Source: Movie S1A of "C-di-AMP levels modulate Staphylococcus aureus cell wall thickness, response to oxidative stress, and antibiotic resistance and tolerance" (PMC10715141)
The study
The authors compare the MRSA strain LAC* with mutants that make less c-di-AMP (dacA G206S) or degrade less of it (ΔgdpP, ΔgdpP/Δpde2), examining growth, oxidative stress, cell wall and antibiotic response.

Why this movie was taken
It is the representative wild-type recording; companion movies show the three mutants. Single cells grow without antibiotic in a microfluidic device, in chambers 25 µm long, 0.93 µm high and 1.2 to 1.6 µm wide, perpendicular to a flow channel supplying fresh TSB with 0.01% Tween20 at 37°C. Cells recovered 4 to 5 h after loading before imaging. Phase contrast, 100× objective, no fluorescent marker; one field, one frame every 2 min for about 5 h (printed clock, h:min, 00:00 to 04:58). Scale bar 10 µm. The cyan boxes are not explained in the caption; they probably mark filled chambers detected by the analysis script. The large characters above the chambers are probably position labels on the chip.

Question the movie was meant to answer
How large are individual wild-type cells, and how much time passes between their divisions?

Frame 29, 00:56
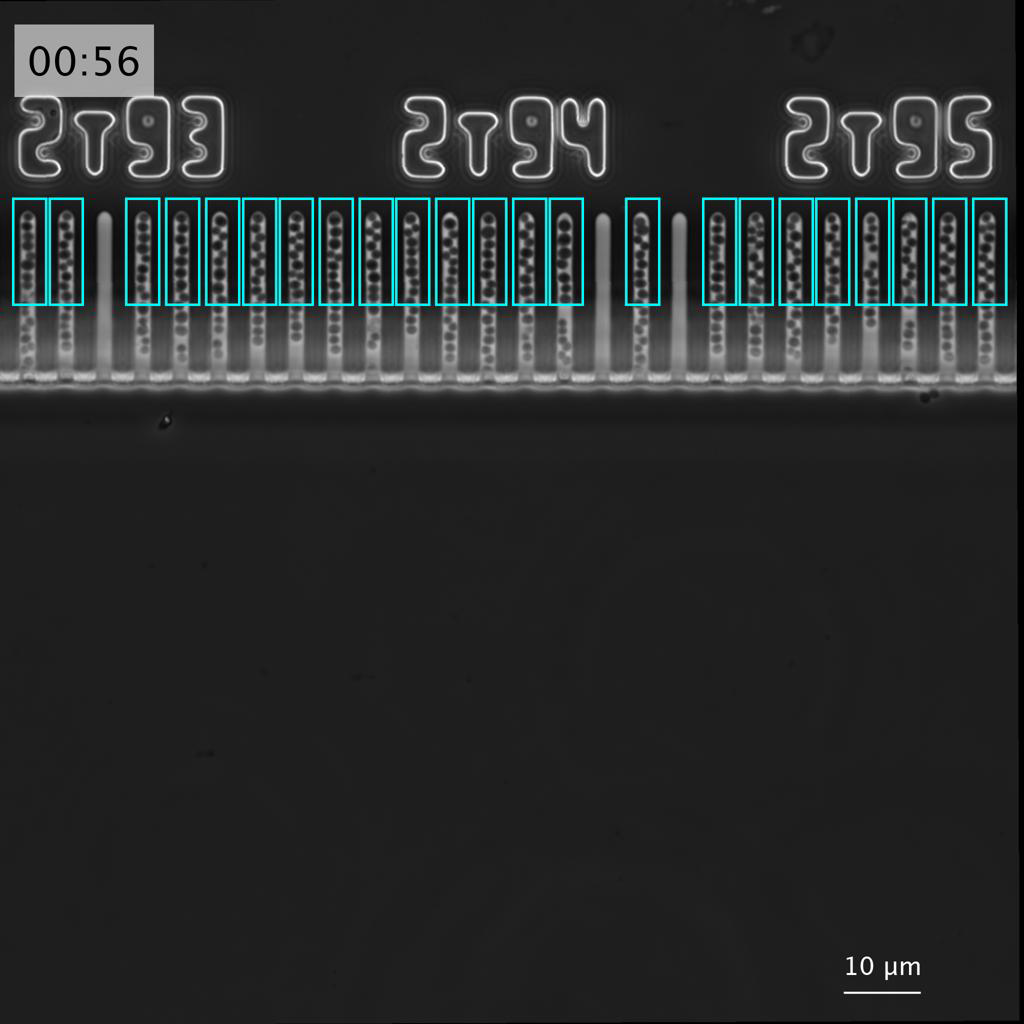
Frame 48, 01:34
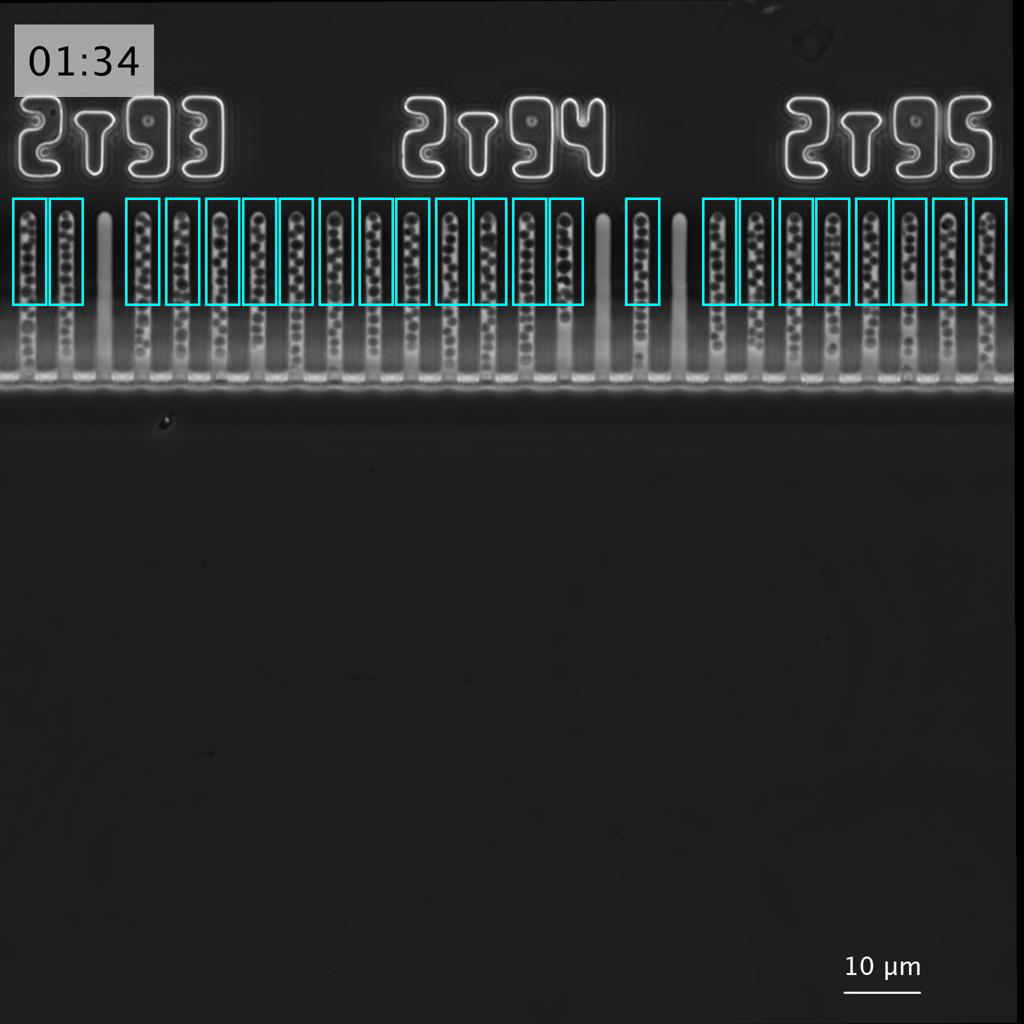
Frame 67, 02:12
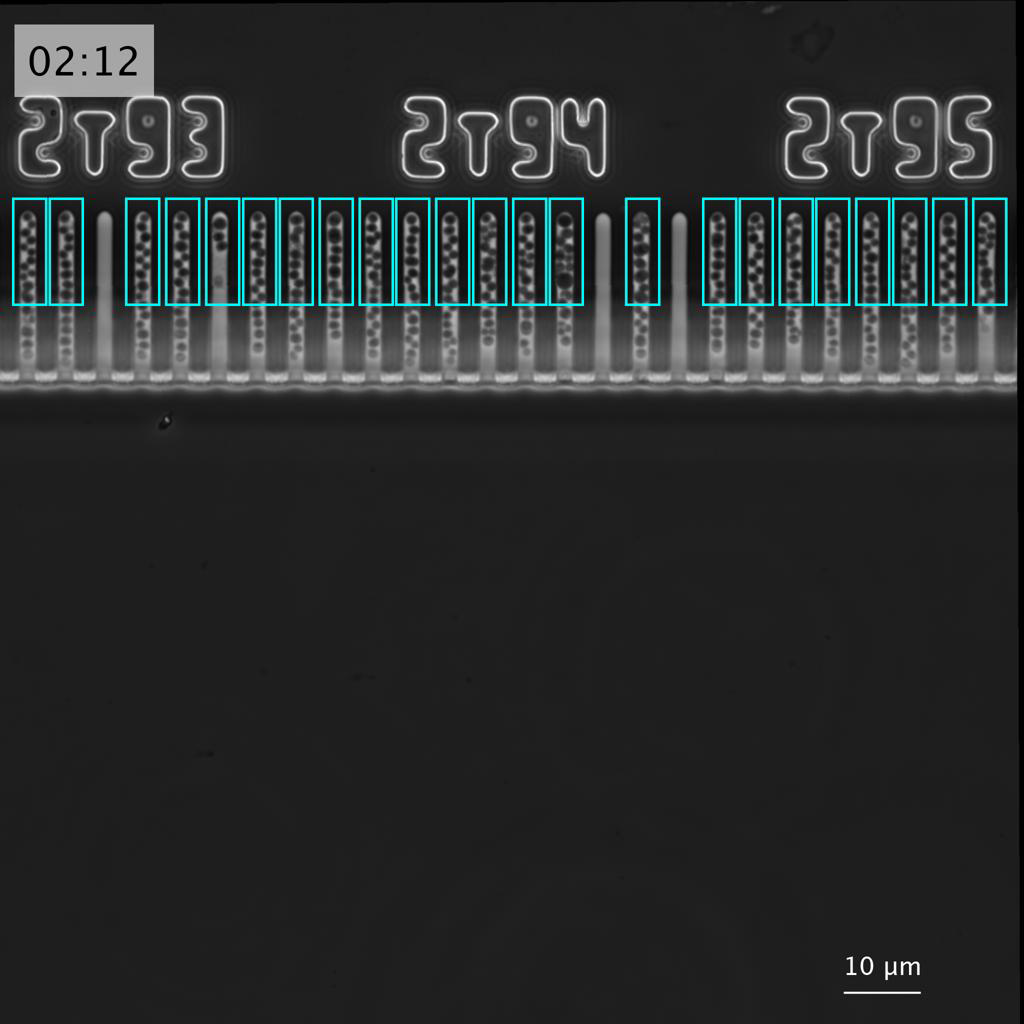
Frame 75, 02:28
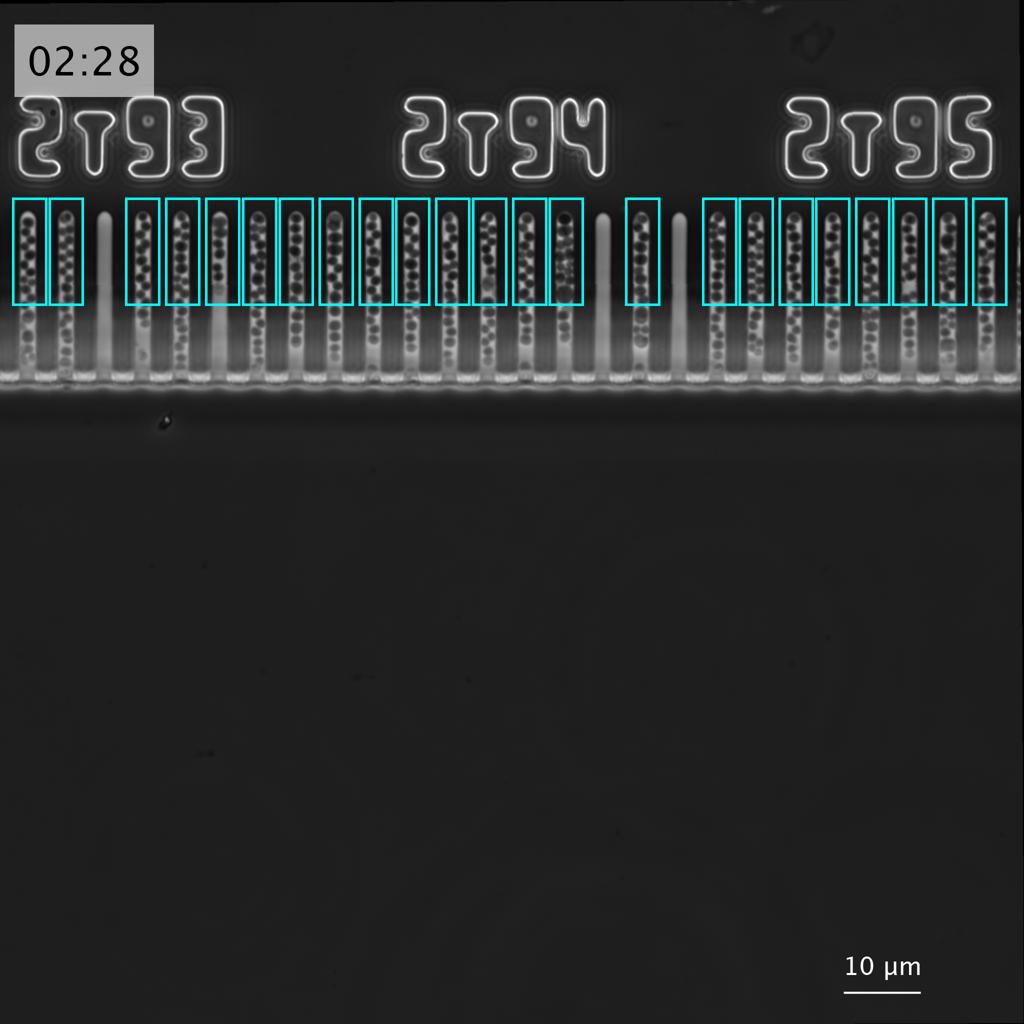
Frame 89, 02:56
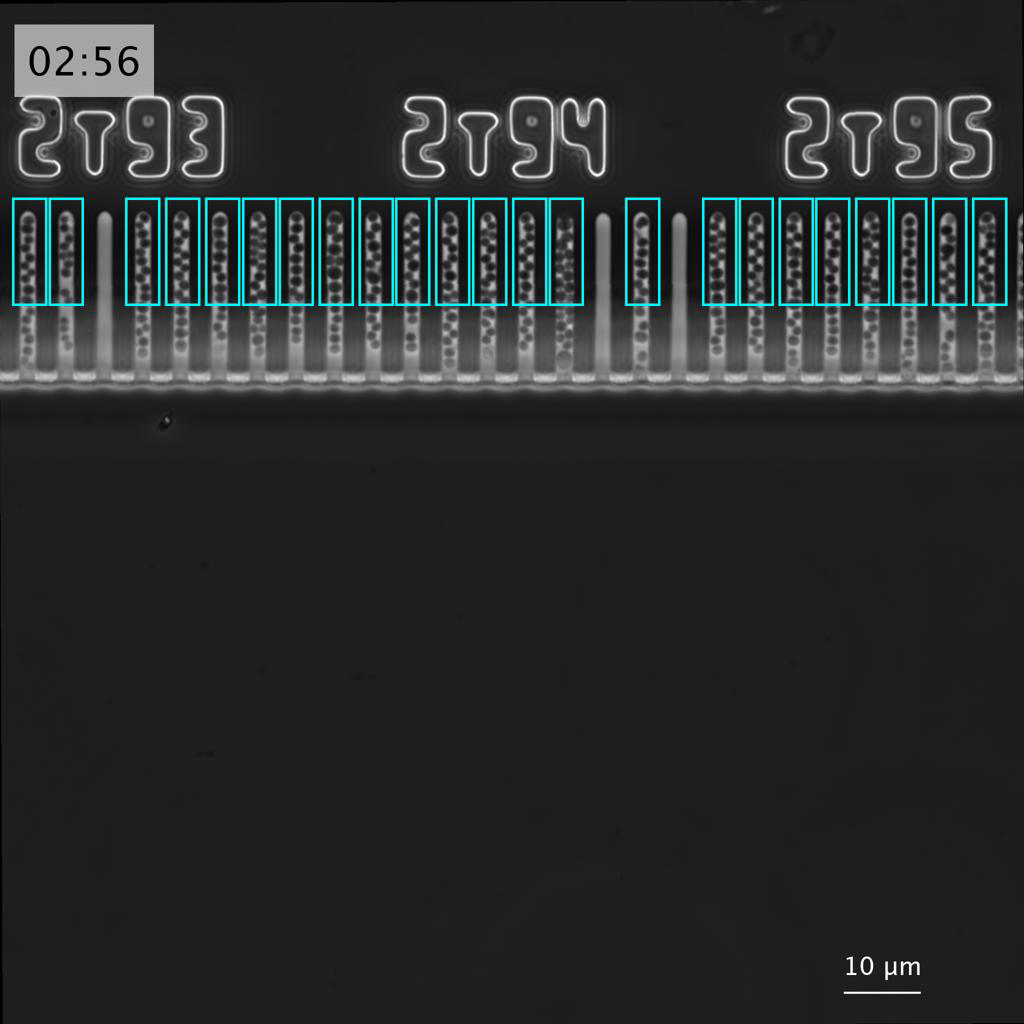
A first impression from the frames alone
Cell contractions, cell deaths and one flush cluster within minutes in separate chambers. Seen: between about 01:42 and 01:52 the swollen cell beneath 2T94 contracts (01:44), a large cell at the right end of the 2T93 group pales (01:46), cells in the isolated chamber and second from the left shrink, darken and fade, and the rightmost file is flushed (01:42). Failures are rare over five hours, so this grouping may exceed chance. Inference: a shared pulse in pressure, osmolarity, temperature or medium flow could trigger cells that are already fragile. The notes treated these as independent events.

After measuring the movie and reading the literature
Clustered bacterial cell failures may be chance
Within about ten minutes, cells in four separate chambers contracted or faded and a fifth chamber lost most of its cells, but such failures happen all through this recording and a group this tight is not clearly more than chance.

First, what could not be run: no pump or pressure log, second field, deliberate pulse or second wild-type movie is available, so a shared cause is untested here. What could be tested is whether the grouping beats chance; for cell failures it does not, and for failures pooled with flushes it is borderline.

Wild-type Staphylococcus aureus cells grow in single file in blind chambers fed by a flow channel. Between 01:42 and 01:52 the first reader saw five events in five chambers. All 5 are real: a swollen cell contracts between frames 52 and 53, a large cell becomes a pale ghost between 53 and 54, an end cell darkens at 54 and fades by 57, another darkens at 52-53 and pales at 54, and one chamber loses most of its file at 52. Focus and background are steady then, while background signals flag frames 7, 45 and 90.

Such events are not rare in this field. Shuffled strips of all 23 filled chambers, time and place hidden, gave 25 definite failures in 17 chambers and 14 gaps. Frames 52-57 hold 5 of 25 failures and 7 of 39 events with flushes, against 1.0 and 1.56 expected. As a window named in advance that would be strong (p=0.0027, 0.0005). It was picked for being busy, so the fair test asks how busy the busiest window gets: p=0.15 for failures, 0.036-0.066 with flushes, 0.10-0.15 with all events, 0.59 and 0.20 without the weakest event, 0.21 by automatic detection. The test has low power for a trigger adding four or five deaths (29%, 59%).

Other evidence is mostly against a pulse. Onsets are staggered, chambers scattered, and the other 18 chambers show no exceptional step, though motion is mildly raised at 53-54. Real field-wide changes at frames 7, 45 and 90 were followed by 0, 0 and 1 definite failures in six frames; frame 90 has some flushes nearby. Mixed end states do not decide, since one shock gives both in E. coli (PMC3869158).

In the mutants, similar single events occur; 0 of 3 movies shows a demonstrated cluster, and apparent ones match focus loss.

The paper does not report deaths or their timing from these movies; Fig S1A shows about 6-7% PI-positive wild-type cells in batch. Nearest work is spontaneous lysis of clpX mutants (PMC6760813). Conclusion: events seen; shared trigger not supported; chance grouping about 80% likely (inference), for this one wild-type film only.

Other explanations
1. Shared brief pulse of flow, pressure, osmolarity or temperature, about 14%. Tests it needs and that could not be run: pump or pressure log, other fields of the same chip, a deliberate pulse. FOR: densest window; p=0.036-0.066 for failures plus flushes; syringe pump at 0.5 mL/h; motion in unaffected lanes z=1.7 and 1.9 at frames 53-54; whole-row motion at 54 is second highest of the film, z=2.3; dark area in unaffected lanes steps by z=-2.4 at 54, fourth largest step. AGAINST: no change of channel brightness; staggered onsets; mixed outcomes; result vanishes when the weak x=66 event is left out (p=0.20) or uncertain events are included (p=0.15; 0.10 for distinct lanes). Where the field really was disturbed, failures do not consistently follow: in the 6 frames from frame 7, 45 and 90 there are 0, 0 and 1 definite failures (0, 1 and 3 with flushes). Frame 90 is the partial exception: 4 failures or flushes in frames 87-92, one lane visibly emptying from 88.
2. Focus, illumination or registration artefact, about 2%. AGAINST: quiet controls at 50-57; contracted and paled cells stay so for many frames.
3. Division or movement in depth mistaken for failure, about 3% for the set, more for x=66. AGAINST: persistent ghosts at x=219 and 641, persistent shrunken cell at x=488.
4. Chemical or phage signal between chambers, about 1%. AGAINST: distant dead-end chambers opening to flowing medium.

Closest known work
Nearest opened: PMC6760813 (passages), phase-contrast time-lapse of S. aureus without antibiotic; 16±6% of clpX mutant cells lyse spontaneously. Same: single S. aureus fading during growth. Differs: mutant, 30°C, semisolid surface, no timing analysis. PMC12755775 (passages): lysed cells frequent in ΔcxaR, virtually absent in the parent; stills. PMC3869158 (passages): E. coli lacking mechanosensitive channels after hypo-osmotic shock; some burst to ghosts, some leak but stay phase dark, so one trigger can give mixed fates. PMC12416834 (passages): S. aureus in a mother machine; no deaths in the passages found. PMC5369309 (passages): E. coli mother machine; no death analysis found. Abstracts only: PMC8372035, PMC5380435. Left as new: only a count of spontaneous failures in one wild-type film (25 definite), not a synchrony effect. I found no paper on synchronous failures across chambers in 7 searches.

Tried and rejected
Field-wide signal at 50-57 in background, empty chamber, channel edge, label sharpness, motion, dark area, cell darkness: none exceptional. Dark-drop clusters in ΔgdpP and dacA G206S: coincide with focus loss. Frame 90 as a rival cluster: largest background change, looked at; one lane empties already from 88, before the change. Pooled failures plus flushes at p=0.036-0.049 not accepted, because it is one of several event definitions, hangs on the weak x=66 event, and is 0.066 under independent times. Limits: one scorer; I had seen the window first and recognised its strips, which favours finding clustering; only the top ~100 px scored by eye, so deeper events are missed; the automatic dark-drop detector finds few of the palings.

